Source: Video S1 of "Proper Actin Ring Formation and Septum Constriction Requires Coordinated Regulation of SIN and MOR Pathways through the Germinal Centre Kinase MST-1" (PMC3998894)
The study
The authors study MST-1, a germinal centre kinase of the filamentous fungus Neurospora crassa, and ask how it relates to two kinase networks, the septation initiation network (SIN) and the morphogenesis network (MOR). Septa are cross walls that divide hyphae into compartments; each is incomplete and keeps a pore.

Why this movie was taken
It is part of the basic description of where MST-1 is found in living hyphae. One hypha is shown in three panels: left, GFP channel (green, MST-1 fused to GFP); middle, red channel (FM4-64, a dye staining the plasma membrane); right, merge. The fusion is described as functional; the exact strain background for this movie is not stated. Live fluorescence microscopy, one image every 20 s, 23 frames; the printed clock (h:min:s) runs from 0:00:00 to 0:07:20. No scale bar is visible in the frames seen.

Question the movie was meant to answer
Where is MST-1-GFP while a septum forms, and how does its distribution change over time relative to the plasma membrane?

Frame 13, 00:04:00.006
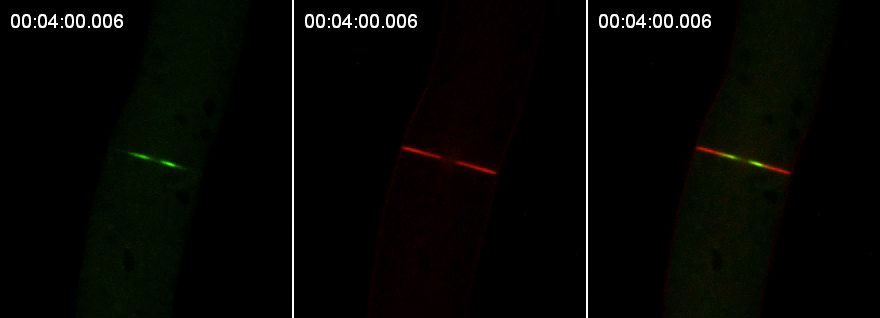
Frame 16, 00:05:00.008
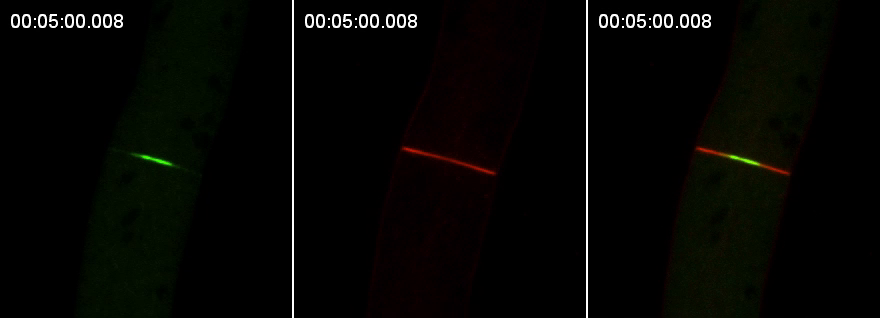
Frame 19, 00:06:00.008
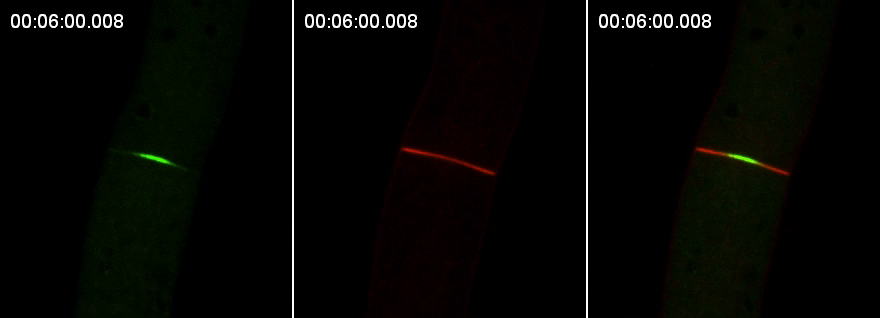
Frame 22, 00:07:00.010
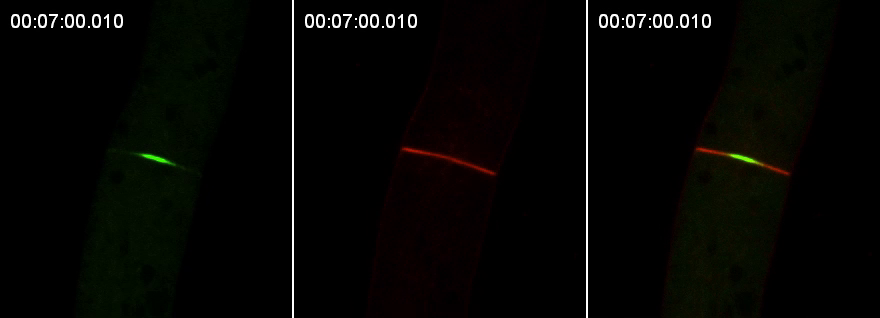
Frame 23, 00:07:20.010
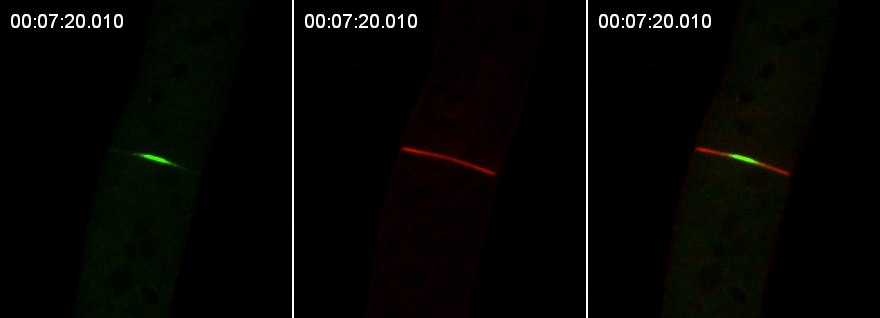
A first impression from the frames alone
MST-1 leaves older septal membrane only while the rim advances; the final patch is about as wide as the two trailing zones joined. Seen: from about 2:00 to 4:00 each rim carries a bright MST-1 zone, roughly 11-17% of the hyphal width, with older membrane behind it losing signal. After the rims meet, the patch spans about a third of the width, close to two such zones end to end, and it keeps that width to 7:20. Inference: at about 8% of the hyphal width per minute, a zone this long means MST-1 stays at a given place for roughly 1.5-2 min during ingrowth. If release were a simple timer, the outer parts of the patch should have dimmed and the patch narrowed over the roughly two minutes after closure; no narrowing is seen. Release may therefore be coupled to rim advance, for example to ring disassembly behind the edge, and stop when constriction stops. The stationary width could also be set by a separate scaffold on the inner third, as the formin BNI-1 is reported to end on the innermost third. Saturation at the centre could hide slow loss there, but would not hide narrowing of the unsaturated edges.

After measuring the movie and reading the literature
Kinase nearly stops fading once septum closes
In the one fungal cross wall filmed, the kinase MST-1 fades from older wall with a half-time of about a minute while the wall closes, then almost stops fading within about 20-80 s of the edges meeting, leaving a central patch; the signal is roughly what a ring that keeps most of its protein would give, so shedding is not shown.

MST-1 is a kinase that marks the closing edge of a Neurospora cross wall. The first reader proposed that it leaves older septal membrane only while the edge advances, so that the last two trailing zones freeze into the final patch. The decisive tests, bleaching and arresting the ring midway, cannot be run here, and only one septum shows MST-1.

In that septum the main contrast is real. Fixed points behind the early rim fall to about 0.4-0.5 of peak in 60 s and about 0.2 in 120 s. After closure fading is significantly slower in 6 of 7 testable bins; the seventh slows without significance. Early places fall almost to zero, while those nearer the centre stop at 11-68% of peak. Continued uniform loss predicts much dimmer flanks. Saturation and bleed-through are small. Blur from the bright centre may supply a quarter to over a half of the flank signal, not all of it, and a late rise on the right flank is unexplained.

Three details of the reading fail. The patch narrows from 39% to 30% of the septum in frames 14-17 before nearly settling at 27-30%. The trailing zone roughly doubles in length, so the match to two zones holds only for the last ones. The half-time is nearer 1 minute than 1.5-2.

The step to release is weaker. A flat section through a shrinking ring brightens as 1/R if the ring keeps its protein. The fitted exponent is -0.86 to -1.29, depending on the radius used, and wider still if display gamma is unknown. Constant density is excluded; exact retention is not shown. Total content drifts up during ingrowth, and falls about 30% at frames 14-17, which may be loss or section geometry. Release balanced by recruitment, or a scaffold, would also fit. I prefer a largely retained ring at about 50%.

Other ring proteins urge caution: BNI-1 patches in the mutant movie narrow after closure over tens of minutes, and the wild-type BNI-1 ring goes on shrinking. This movie follows MST-1 for only about 2 minutes after closure.

The paper's Fig. 2A shows the same central bar for MST-1 and DBF-2 and the legend reports accumulation round the pore, without widths or rates; Fig. 3 shows no MST-1. Nearest in print, PMC4011870 describes formin on the innermost third and BUD-4 on the inner half. What is left as new is a measured slowing of MST-1 loss at closure, in one septum.

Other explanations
1. Release coupled to rim advance (first reader). FOR: 6 of 7 bins slow near closure; content drops about 30% in frames 14-17. AGAINST: no net fall in annular content during ingrowth, so any release must be matched by recruitment; exchange was not measured. About 20%.
2. Separate scaffold on the inner third to half. FOR: BUD-4 covers the inner half and persists; SIN proteins persist at the pore; flanks keep a graded fraction of peak. AGAINST: no scaffold is imaged, and the patch is narrower than an inner half. About 15%.
3. Constant-rate timer with no supply. AGAINST: checks. Under 5%. A timer with continued supply over the whole patch is not excluded (within the remaining 10%).
4. Optics or display as the main cause. FOR: blur may give a quarter to over a half of flank signal, septum bows, right flank at s=78-84 rises after closure, unexplained. AGAINST: few capped pixels; blur alone gives only 40 of 128 at s=36 and 100 of 251 at s=74. About 10%.

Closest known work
NEAREST: PMC4011870 (opened; text only). Same organism and membrane dye: formin follows the advancing edge, is excluded from the rest of the plate, ends on the innermost third and then disappears; BUD-4 ends on the inner half and stays. Left as new: MST-1, the local fading rate, and its slowing at closure.
PMC3804505 (opened): DBF-2, SID-1 and CDC-14 form constricting rings and remain at the mature pore. Same fate for MST-1's pathway partners; no widths or decay in the passages read.
PMC3265482 (opened): BUD-6 follows the leading edge and stays at the pore over four hours; BNI-1 fades gradually.
PMC6063732 (opened): C. elegans rings; constriction-coupled disassembly against retention (1/R). Supplies the same two choices and favours disassembly with compression feedback for myosin, against the retention I prefer here.
PMC8262875 (opened): related kinase SmKIN3 at septa; no ring dynamics in the passages read.

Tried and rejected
Saturation as cause of steady width. Bleed-through as the whole flank signal. Blur as the whole flank signal (partial contribution kept). Constant zone length and no narrowing after closure. Timer with uniform loss. 'Matches two zones' as evidence of mechanism: depends on frames chosen. Retention as proven: exponent depends on radius and gamma. S4 as repeat: BNI-1, delta mst-1, saturated green, abnormal septa, interpolated clock; its second-of-pair patch narrows 52 to 37 px between about 11 and 21 min and is gone by about 26 min, and the bottom patch 93 to 58 px between about 24 and 45 min. This speaks against a general rule that post-closure patches keep their width, and such slow narrowing would be missed in the 2 min available here. S2 (BNI-1, wt, 120 s steps, no membrane dye): green x-extent falls 112 to 28 units and goes on shrinking late (42 to 28, frames 6-10). S5: clipped projection. Earlier per-place rates with only 2-3 points (s=42, 44, 72) are not used.

